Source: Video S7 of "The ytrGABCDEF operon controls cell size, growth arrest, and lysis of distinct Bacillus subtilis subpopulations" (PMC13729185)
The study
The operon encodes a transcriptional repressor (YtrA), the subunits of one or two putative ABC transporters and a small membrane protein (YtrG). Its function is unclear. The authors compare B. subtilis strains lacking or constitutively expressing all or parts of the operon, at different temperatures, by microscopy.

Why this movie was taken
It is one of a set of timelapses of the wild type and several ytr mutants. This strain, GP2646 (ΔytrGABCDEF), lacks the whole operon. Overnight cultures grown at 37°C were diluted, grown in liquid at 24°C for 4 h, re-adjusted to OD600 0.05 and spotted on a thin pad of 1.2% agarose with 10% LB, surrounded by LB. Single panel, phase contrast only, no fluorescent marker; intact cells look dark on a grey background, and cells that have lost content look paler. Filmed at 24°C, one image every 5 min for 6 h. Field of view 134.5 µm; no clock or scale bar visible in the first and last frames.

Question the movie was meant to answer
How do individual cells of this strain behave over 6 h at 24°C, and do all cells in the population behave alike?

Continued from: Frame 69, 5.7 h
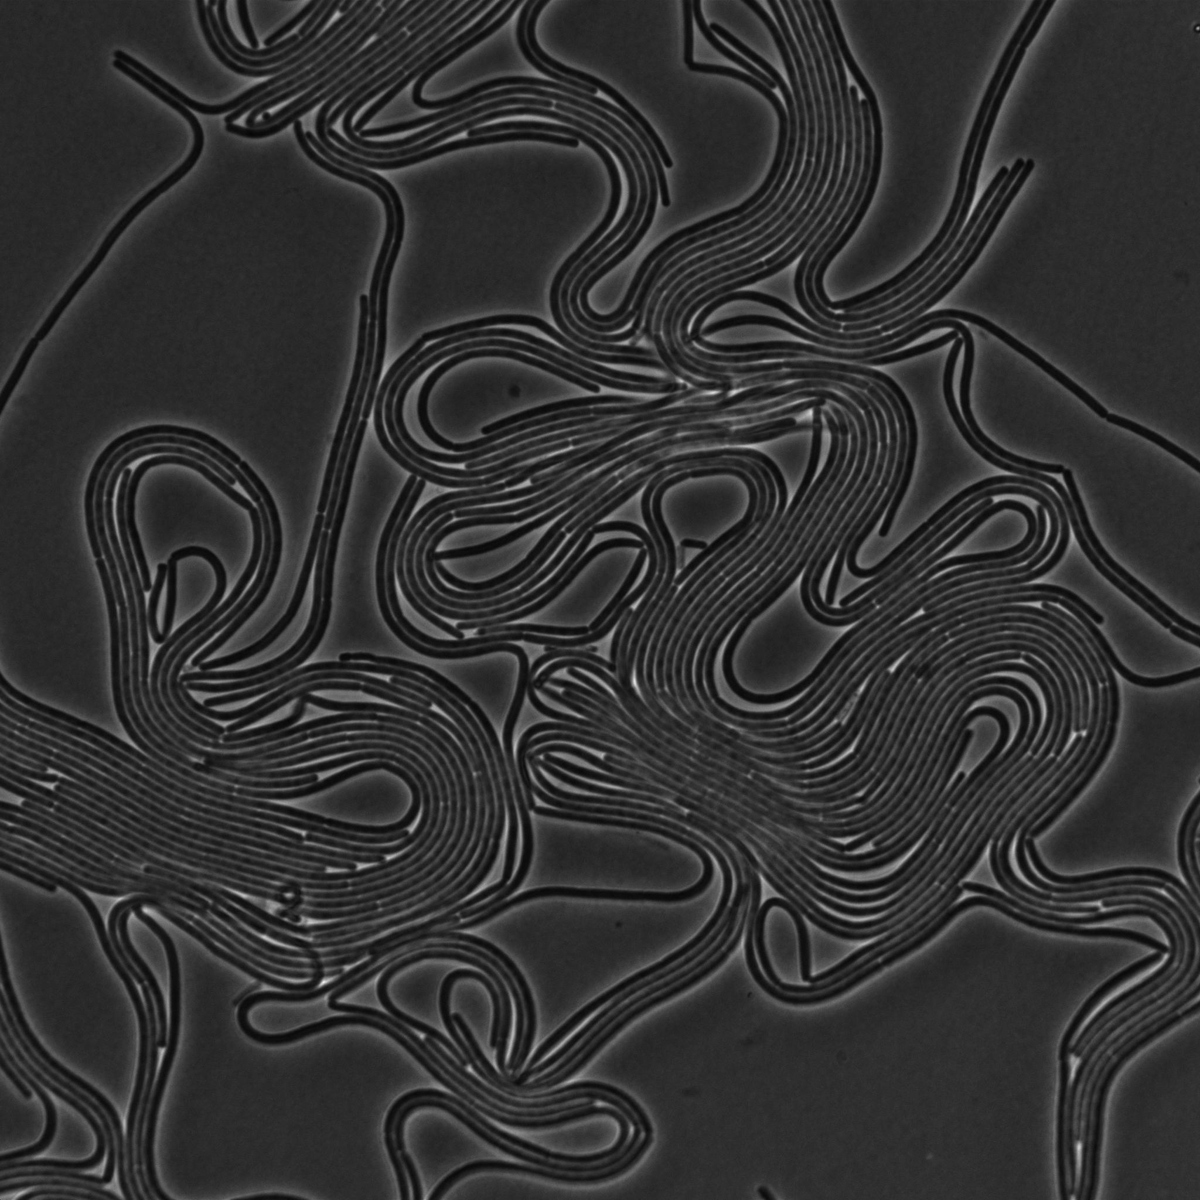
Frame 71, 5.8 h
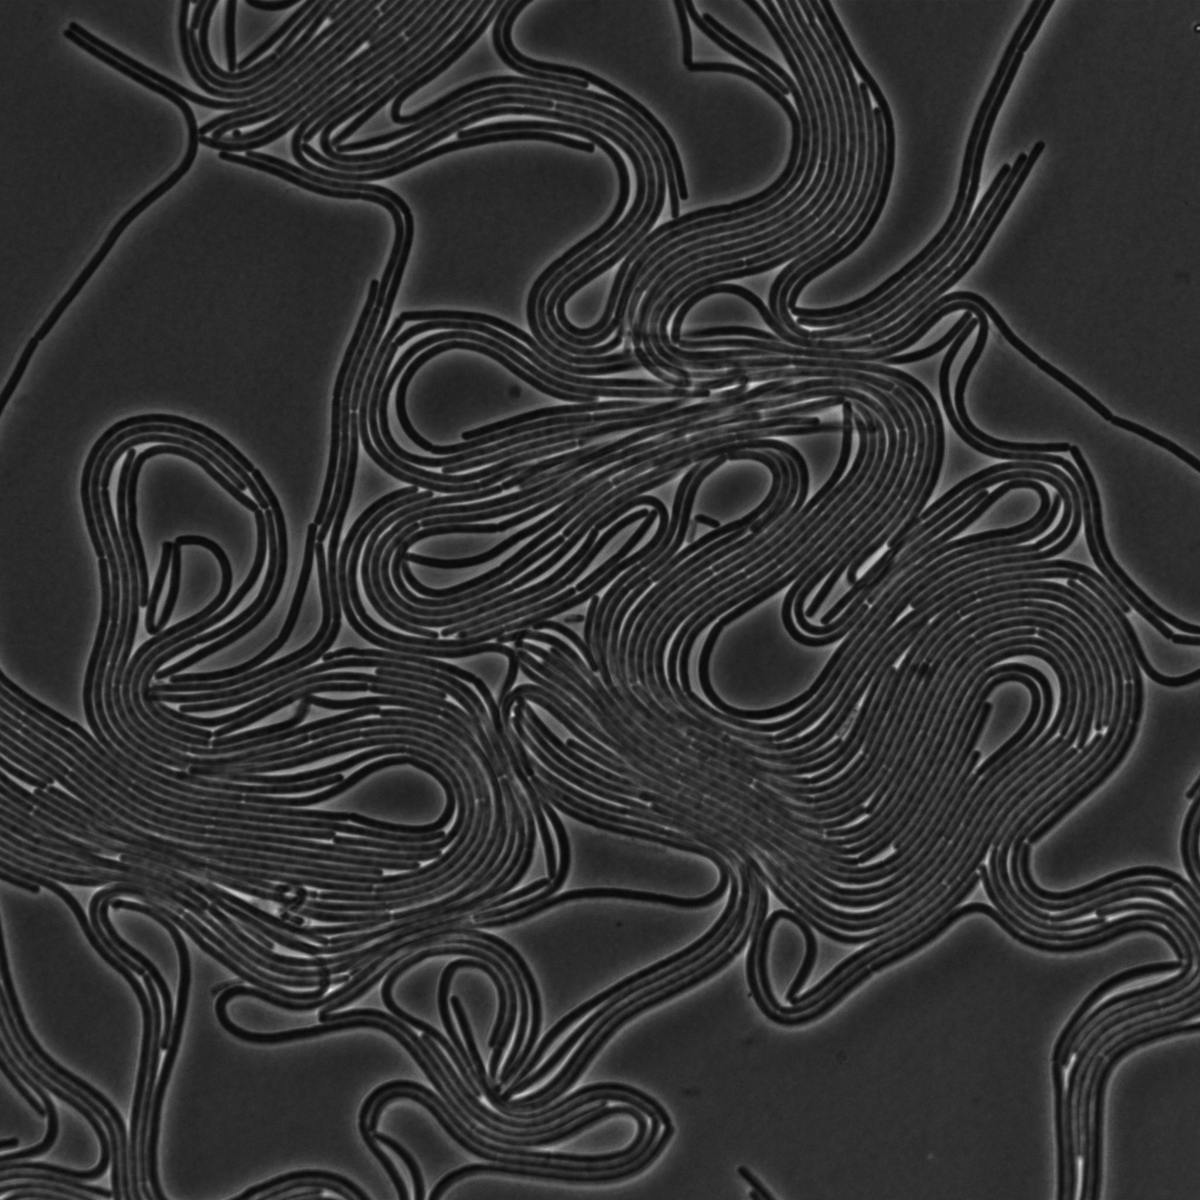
The growers keep elongating without paling, and the central bundle and left cluster now meet along most of their facing edges. The central bundle's left folds advance about 5 µm in 10 minutes, its upper loop reaches the left cluster's vertical chain, and lower down the linking chain is squeezed as strands on both sides start to blur. The blurred, overlapping zone of the left cluster also spreads along its lower edge. Overlap thus grows in separate lineages at once, consistent with compression in dense packs rather than a peculiarity of one bundle.

Where agarose remains, growth still takes it: the vertical chain's tip slides about 9 µm beneath the upper bundle, and the far upper-left tip advances about 6 µm. Spare space inside the central bundle shrinks as one open pocket collapses to a slit between parallel strands.

The trapped short cell is carried along with its grey neighbour, dark but unelongated. No further growing cell visibly lyses, so most envelopes still tolerate this compression, although overlap could hide a failure.

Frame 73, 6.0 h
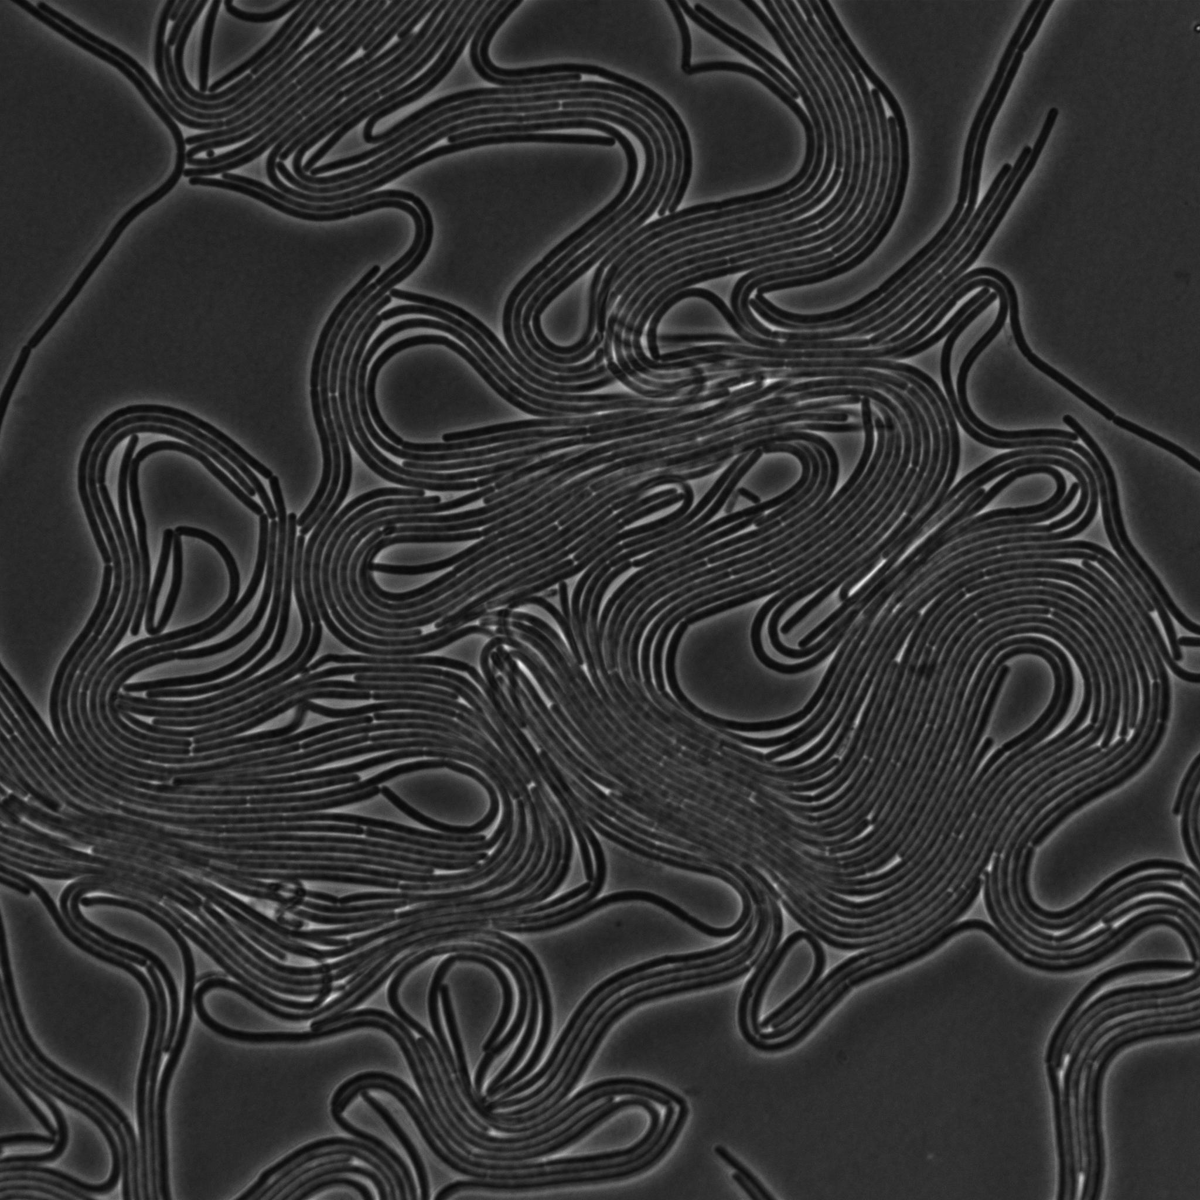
The growers keep elongating without paling to the end, and the lane between the central bundle and left cluster is now closed along most of its length. The bundle's left folds advance about 5 µm, bowing the left cluster's vertical chain outward, while the left cluster's upper loop is pressed flat against them. Inside the bundle, the remaining slit closes by 5.9 h as strands pack side by side, and overlap spreads further toward the bundle's left edge, so growth probably uses both spare plane and a second layer.

Joints still give way: at the right-hand corner, one pole slips past its partner by 5.9 h and then pokes outward, and another link parts farther down that chain.

The trapped short cell is carried along, dark but unelongated. Over 6 h at 24°C, cells lacking the operon therefore behave unequally: most grow and divide as chains that tolerate compression, a few stall and mostly lose content, and one strand of a growing cluster was seen to crumple and lyse. This one field cannot attribute any of these fates to the deletion.

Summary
*Bacillus subtilis* rods elongate by inserting wall along their sides while hydrolases cut old wall; daughters stay chained until their shared septal wall is cut. At 0 h, about a dozen intact rods were visible alongside pale ghosts and partly emptied or short cells. The intact rods grew from the start, doubling in 60–90 min at first and in about 45–60 min from 0.8 to 3.2 h, at nearly constant width and darkness. Septal links parted in straight chains from 0.5 h, but many poles stayed together. With ends held by drag, elongation became buckling from about 2 h and loops and bundles by 3.2 h; friction-driven buckling of growing chains is known from other *B. subtilis* work (PMC6533293). From 4.3 h many sharply bent joints opened, and freed poles slid past each other without paling. Free tips turned along the chains they met, which needs no signalling. One strand of the left cluster crumpled from 2.9 h, thinned, and lysed between 4.1 and 4.2 h. From about 4.75 h overlapping strands suggested cells leaving the single layer, and by 6.0 h separate lineages were pressed together. The early non-growers never resumed growth while they could be followed.

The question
The cells do not behave alike. Most intact rods grow and divide as long chains for 6 h at 24°C, but one cell of a growing lineage visibly lyses. A minority never grows: ghosts are present at 0.0 h, and one dark stalled rod pales at 2.0 h. The isolated grey rod pales further at about 4.1 h. The isolated short rod dims slightly and turns thin and pale at about 5.3 h. One short dark cell stays dense and unelongated through 6.0 h. In the single wild-type movie of the set, ghosts were also present at the start, but every intact dark rod grew, and total cell area doubled about as fast. The answer is clear that cells differ, but only partial on how often: few founders are visible and overlap could hide lysis. One field per strain cannot show whether deleting the operon causes any fate.

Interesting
1. Three stalled cells lost content when, or within 10 min after, a growing chain pressed on them (2.0, 4.1 and 5.3 h), though a fourth was pushed about and stayed dark. Stalled cells may have weak envelopes that fail under load. The first two losses are secure, the third less so because of halo. Membrane-potential and permeability dyes from dilution onward, alongside wild type, would test it.

2. The strand that lysed had first been bent into short, tight kinks and had narrowed to about 0.5 µm (2.9–4.1 h). A local wall defect could make a cell fold and then burst, or folding alone could break it. The lysis is secure, the cause unknown. Wall labelling and counts of kinked cells in many fields of both strains would separate these.

3. Chains stayed longer than in the wild-type field: at 3.2 h there were about 6 free ends per 100 µm of cell length, against 12. Slower septal cutting could explain the heavier folding, and load may finish partly cut septa. With one field each this is only a hint. Counting separation in straight and bent chains across replicates, with hydrolase mutants such as Δ*lytF*, would test it.

